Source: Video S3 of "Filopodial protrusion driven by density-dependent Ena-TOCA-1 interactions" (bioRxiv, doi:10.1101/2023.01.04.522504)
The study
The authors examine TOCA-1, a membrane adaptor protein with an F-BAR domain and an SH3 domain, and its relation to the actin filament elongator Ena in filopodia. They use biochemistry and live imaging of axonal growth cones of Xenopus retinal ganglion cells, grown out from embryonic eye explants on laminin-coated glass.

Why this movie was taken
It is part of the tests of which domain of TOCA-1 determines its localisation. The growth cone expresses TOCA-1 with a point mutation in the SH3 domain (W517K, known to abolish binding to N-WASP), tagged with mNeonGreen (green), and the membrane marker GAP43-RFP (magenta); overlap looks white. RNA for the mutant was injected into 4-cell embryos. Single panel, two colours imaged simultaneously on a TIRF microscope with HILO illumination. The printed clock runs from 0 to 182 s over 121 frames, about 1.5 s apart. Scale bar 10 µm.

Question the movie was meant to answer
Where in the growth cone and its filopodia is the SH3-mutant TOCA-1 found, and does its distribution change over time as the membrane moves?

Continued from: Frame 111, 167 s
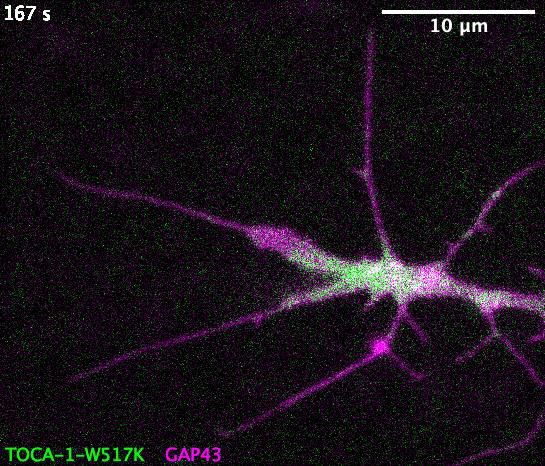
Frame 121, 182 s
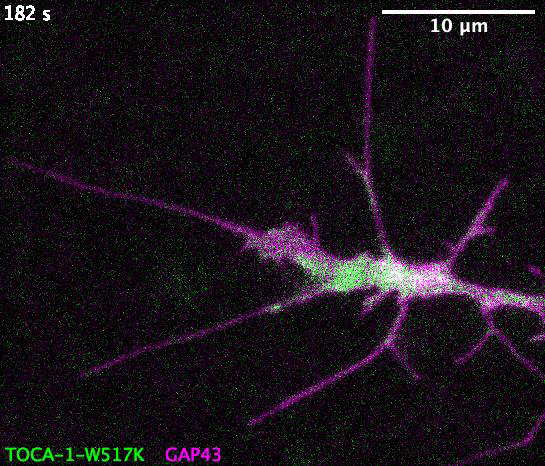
The growth cone draws its lower front arm into a thin shaft while the upper arm's filopodium advances, and TOCA-1-W517K stays concentrated in the thick hub between them. As the lower arm's root narrows, its signal falls and its tip withdraws nearly 1 µm, consistent with cytoplasm draining back. Small TOCA-1-W517K spots recur on this shaft, beside a tiny twig at about 174-176 s and again at 182 s, probably local swellings, though brief curvature binding is possible. The upper arm's long filopodium extends about 3 µm (11-13 µm/min), and a new spike appears on that arm by 177 s, without tip enrichment.

The spur on the upright filopodium lengthens by over 1 µm as its tip moves outward, so it is a growing twig and not simply the pinned anchor suggested at 167 s.

The side process loses its curved outer segment by 168 s and straightens, probably through detachment and recoil. Below the body, the root twig merges with its neighbour by 174 s, the GAP43-rich body shows again at 170 s, and the long filopodium retracts steadily by nearly 2 µm.

Across the movie, the mutant behaves mostly like mobile cytoplasm with brief accumulation at swellings and branch points. In the companion movie of wild-type TOCA-1, bright spots mark filopodial tips and the leading edge, which are absent here, so the SH3 domain is probably needed for that localisation; weak membrane binding by the mutant remains possible.

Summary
The growth cone explores laminin by extending and retracting filopodia and thin lamella. Actin assembly at filopodial tips probably competes with retrograde flow, and filopodia repeatedly zip together, probably through adhesion opposed by tension, as measured for axon shafts (PMC5478281). From 0 to 28 s, front filopodia merged and the flat side lobe collapsed into a narrow process, which regained a thick root by 47 s and folded on itself by 54 s. The upright filopodium built a small web at its twig (57–65 s); this thinned to a slender branch by 79 s and zipped onto its twig by 86 s. From 110 to 124 s, roots below the body fused and the side process rearranged in sudden steps. The front lamella split from about 133 s, and its lower arm became a thin shaft by 182 s. Some filopodia extended at 11–15 µm/min, well above the mean of about 4 µm/min reported for these neurons (PMC5626553). TOCA-1-W517K was strongest in the thick body, entered roots and wedges as they widened, usually behind GAP43-dominated leading membrane, and drained as they narrowed.

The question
The movie answers most of it. TOCA-1-W517K lies mainly in the central body, neck and axon shaft and is faint in filopodia; their tips are at most slightly above their shafts relative to GAP43. In the companion movie of wild-type TOCA-1, tips are about two to four times above their shafts, so a working SH3 domain is probably needed for tip enrichment, although only one cell of each is compared. The mutant's distribution does change with the membrane. At the twig marked by the authors' arrow it rose from 53 s, about threefold by 65 s while GAP43 rose 40%, stayed nearly twice the shaft's level to 79 s and faded by 85 s. It also rose in a swelling fork of the side process (98–107 s) and in small swellings on filopodia. Cytoplasmic thickness could explain all of these, because GAP43 reports membrane and not volume; GAP43 also fades during the movie, which raises the ratio slowly everywhere. Curvature binding is not excluded. In the relative FBP17, a disordered region beside the F-BAR domain senses curvature better than the F-BAR alone (PMC7649350).

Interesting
1. Pinned-tip zippering. The upright filopodium's branch base slid rearward at about 6 µm/min while its tip stayed put, then the shaft snapped onto it (79–86 s, repeated by 107 s). A point adhesion may let growth cones re-anchor a filopodium sideways. I am fairly confident of the sequence, less of the adhesion. Test by imaging actin and paxillin or talin, and by blocking integrins.

2. TOCA-1-poor body. A round GAP43-rich body came and went within a few micrometres below the body throughout (6–15, 28, 41–51, 74, 115–124, 138 and 155–170 s), several times clear of the visible membrane. It holds less TOCA-1-W517K than thin shafts, which argues against a cytoplasm-filled bleb and favours a vesicle or membrane body, probably tethered because it never drifts away; confidence is moderate. Test with endocytic dye, vesicle markers and fast volumetric imaging.

3. Swellings that ride rearward. TOCA-1-W517K marked swellings moving toward the body at about 5–6 µm/min, below the body (0–42 s) and on the long lower filopodium (80–125 s), matching the branch point's speed. They could be pockets of cytoplasm or curved membrane carried by retrograde flow; I am confident of the motion, not of the cause. Likewise, where webs collapsed (22 and 164 s) TOCA-1-W517K rose relative to GAP43 largely because flat membrane was lost. Test with a cytosolic volume marker, an F-BAR mutant and photobleaching recovery.

